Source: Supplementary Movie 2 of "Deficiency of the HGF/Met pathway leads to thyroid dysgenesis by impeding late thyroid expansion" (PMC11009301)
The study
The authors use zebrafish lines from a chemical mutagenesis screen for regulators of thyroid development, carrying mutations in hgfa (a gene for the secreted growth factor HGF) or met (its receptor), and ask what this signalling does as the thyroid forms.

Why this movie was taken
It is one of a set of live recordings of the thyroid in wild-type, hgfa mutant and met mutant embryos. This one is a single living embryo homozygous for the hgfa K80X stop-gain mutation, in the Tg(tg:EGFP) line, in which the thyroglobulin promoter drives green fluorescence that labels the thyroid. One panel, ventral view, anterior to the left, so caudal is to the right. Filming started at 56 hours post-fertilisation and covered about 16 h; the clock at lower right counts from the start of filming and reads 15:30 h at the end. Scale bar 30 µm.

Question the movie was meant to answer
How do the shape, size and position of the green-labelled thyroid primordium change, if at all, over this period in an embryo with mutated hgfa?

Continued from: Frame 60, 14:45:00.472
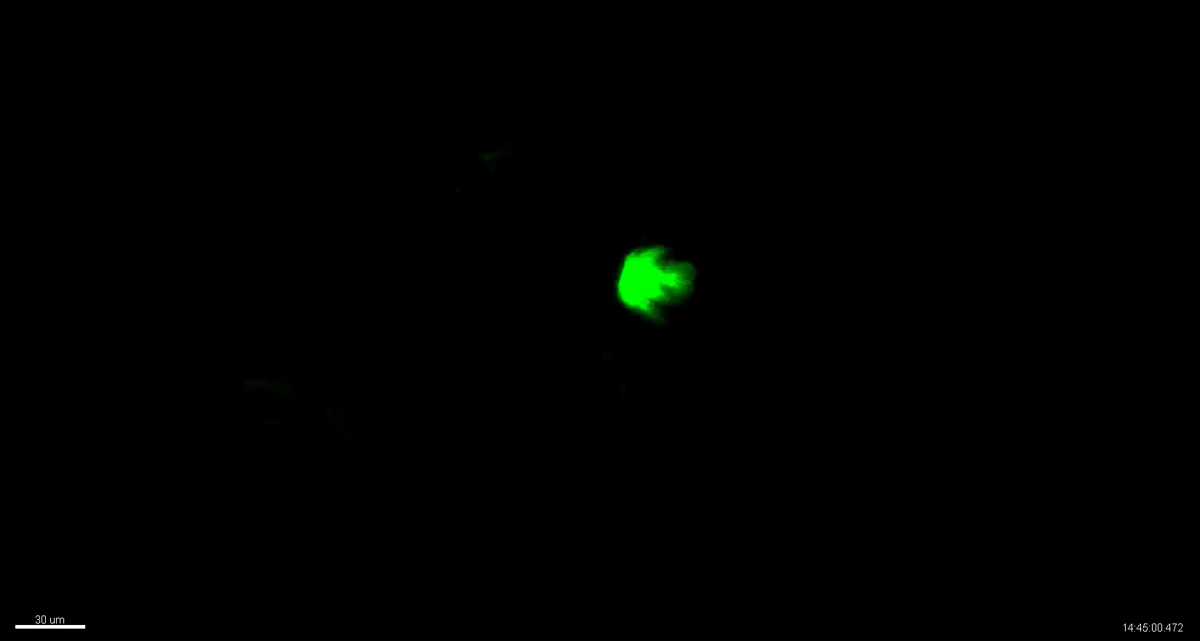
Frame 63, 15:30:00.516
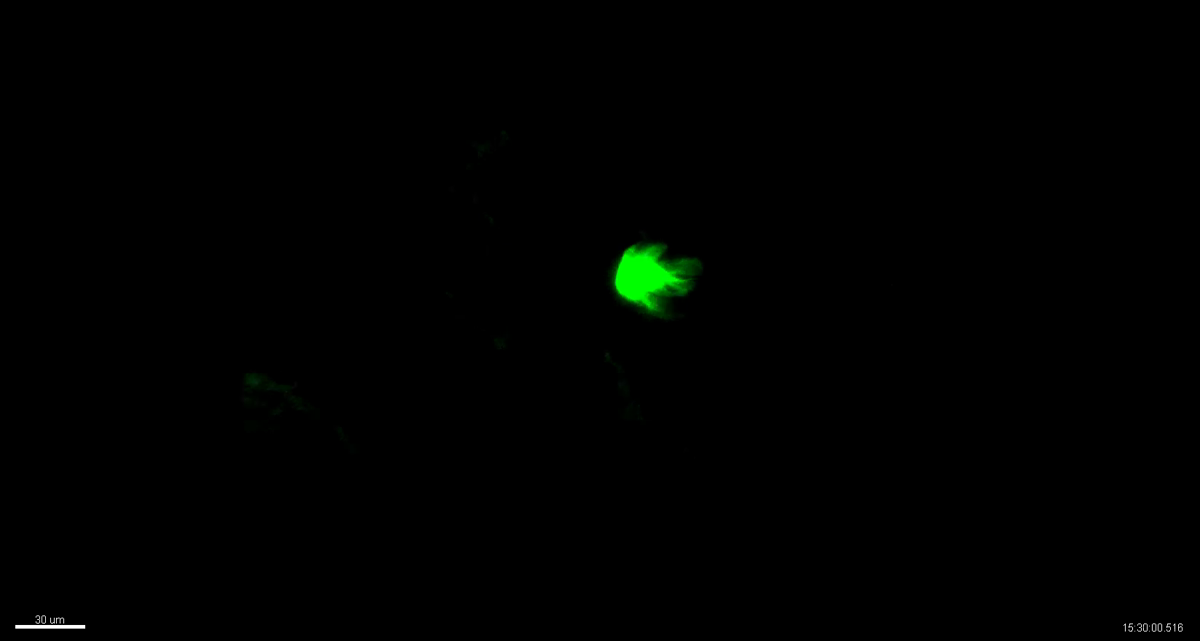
The hgfa mutant primordium ends filming, at about 71.5 hours post-fertilisation, as a lobed fan that is still one cohesive cluster. It reaches roughly 37 by 32 µm, its greatest length so far. The caudal edge gains about 2–3 µm and the anterior edge about 1–2 µm, and no labelled cell detaches.

The caudal lobes are distinct at 15:00 and stay so, one extending slightly further. The oblique lateral lobe is not drawn back, but bends slightly caudally. The EGFP-rich core tapers into these lobes, suggesting rim cells stretching while anchored to it.

Over 15.5 h, the precursors kept thyroglobulin promoter activity, total EGFP rising at least five- to six-fold, yet made no caudal column. In the study's wild-type recording the thyroid is by now about 100 µm long, with two caudal arms joined into a ring, while the met mutant, like this embryo, remains one compact mass under about 40 µm. Hgfa acting through Met is therefore probably needed for caudal extension but dispensable for this differentiation. Some local reshaping also proceeds without Hgfa; the similar met mutant suggests residual Hgfb does little here. Each recording shows one embryo, and whether spreading is blocked or only delayed needs later stages.

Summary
The thyroid primordium of this hgfa K80X embryo is a cohesive group of precursors that express EGFP from the thyroglobulin promoter, so differentiation begins without normal Hgfa. In wild-type zebrafish, the compact primordium expands along the pharyngeal midline from about 55 hours post-fertilisation, with bilateral cords of cells caudally [PMC5884836]. HGF activates Met, which in many epithelia promotes motility and loosens contacts.

The cluster starts roundish, about 23 by 27 µm. By 4:15 it lies about 10 µm further caudal, as a unit, then stops and is compact at 6:15 (about 24 by 23 µm). Later it moves to and fro by about 3 µm and from 11:45 lies slightly further forward. Such steps move the whole cluster at once and are probably passive. Caudal clefts and lobes are seen from about 3:00, so cells probably reshape a little while adhering. EGFP climbs steadily from about 6:00 and totals at least five to six times its starting level by the end, consistent with continued promoter activity and accumulation of the stable protein. From about 13:45 lobes spread sideways and caudally, and filming ends with a fan of about 37 by 32 µm. No labelled cell is seen to detach.

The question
The primordium changes shape modestly and makes little net progress. It stays roundish and about 22–29 µm across for roughly 12 h, lengthens to 31 µm at 13:45, and fans out to about 37 by 32 µm at 15:30. Its anterior edge ends about 5 µm forward of its start and its caudal edge about 13 µm further caudal, as short lobes rather than a column. Brightening makes dim rims easier to see, so part of the enlargement may be apparent.

The movie answers the descriptive question clearly for this embryo (0:00, 6:15, 13:45, 15:30). The study's companion recordings give the contrast. The wild-type primordium starts as a wedge of about 32 µm, sends out two caudal arms and is about 100 µm long with a ring at 15:30. The met mutant stays compact, under about 40 µm. Together they support a need for Hgfa–Met signalling in caudal extension, with one embryo per genotype and no view past 71.5 hours post-fertilisation here. Position is less certain: the faint strands that could serve as landmarks appear only from about 9:00.

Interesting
1. The mutant cells form clefts and lobes yet never a lasting caudal arm, and only in the last two hours do several lobes grow. Protrusion may not need Hgfa, while stabilising or directing it may, or spreading may be late. In migrating endoderm of the gastrula, losing Met reduces persistence with little effect on speed, but Hgf itself is dispensable there [PMC13174448]. Confidence is moderate for reshaping and low for the cause. Tilt could contribute, and fine detail refreshes only every 3 h of the recording, so the coming and going of small lobes is uncertain. Membrane-labelled 3D imaging beyond 72 hours, in hgfa and met mutants, would test this.

2. EGFP rises strongly while spreading fails, and it also rises in the wild-type and met mutant recordings, so differentiation may be uncoupled from morphogenesis and independent of Hgfa–Met. Confidence is moderate, because stable EGFP, cell stacking and changing depth also brighten the signal. Depth-corrected imaging and in situ hybridisation for tg, with wild-type siblings, would test it.

3. EGFP concentrates in an anterior core that tapers into dimmer caudal and lateral lobes. Cells may be anchored anteriorly, perhaps at a shared apical centre, while their outer ends stretch. The rim may instead contain thinner or less differentiated cells. Confidence is low, since saturation hides boundaries. Unsaturated single-cell labelling with apical and junction markers would distinguish these.

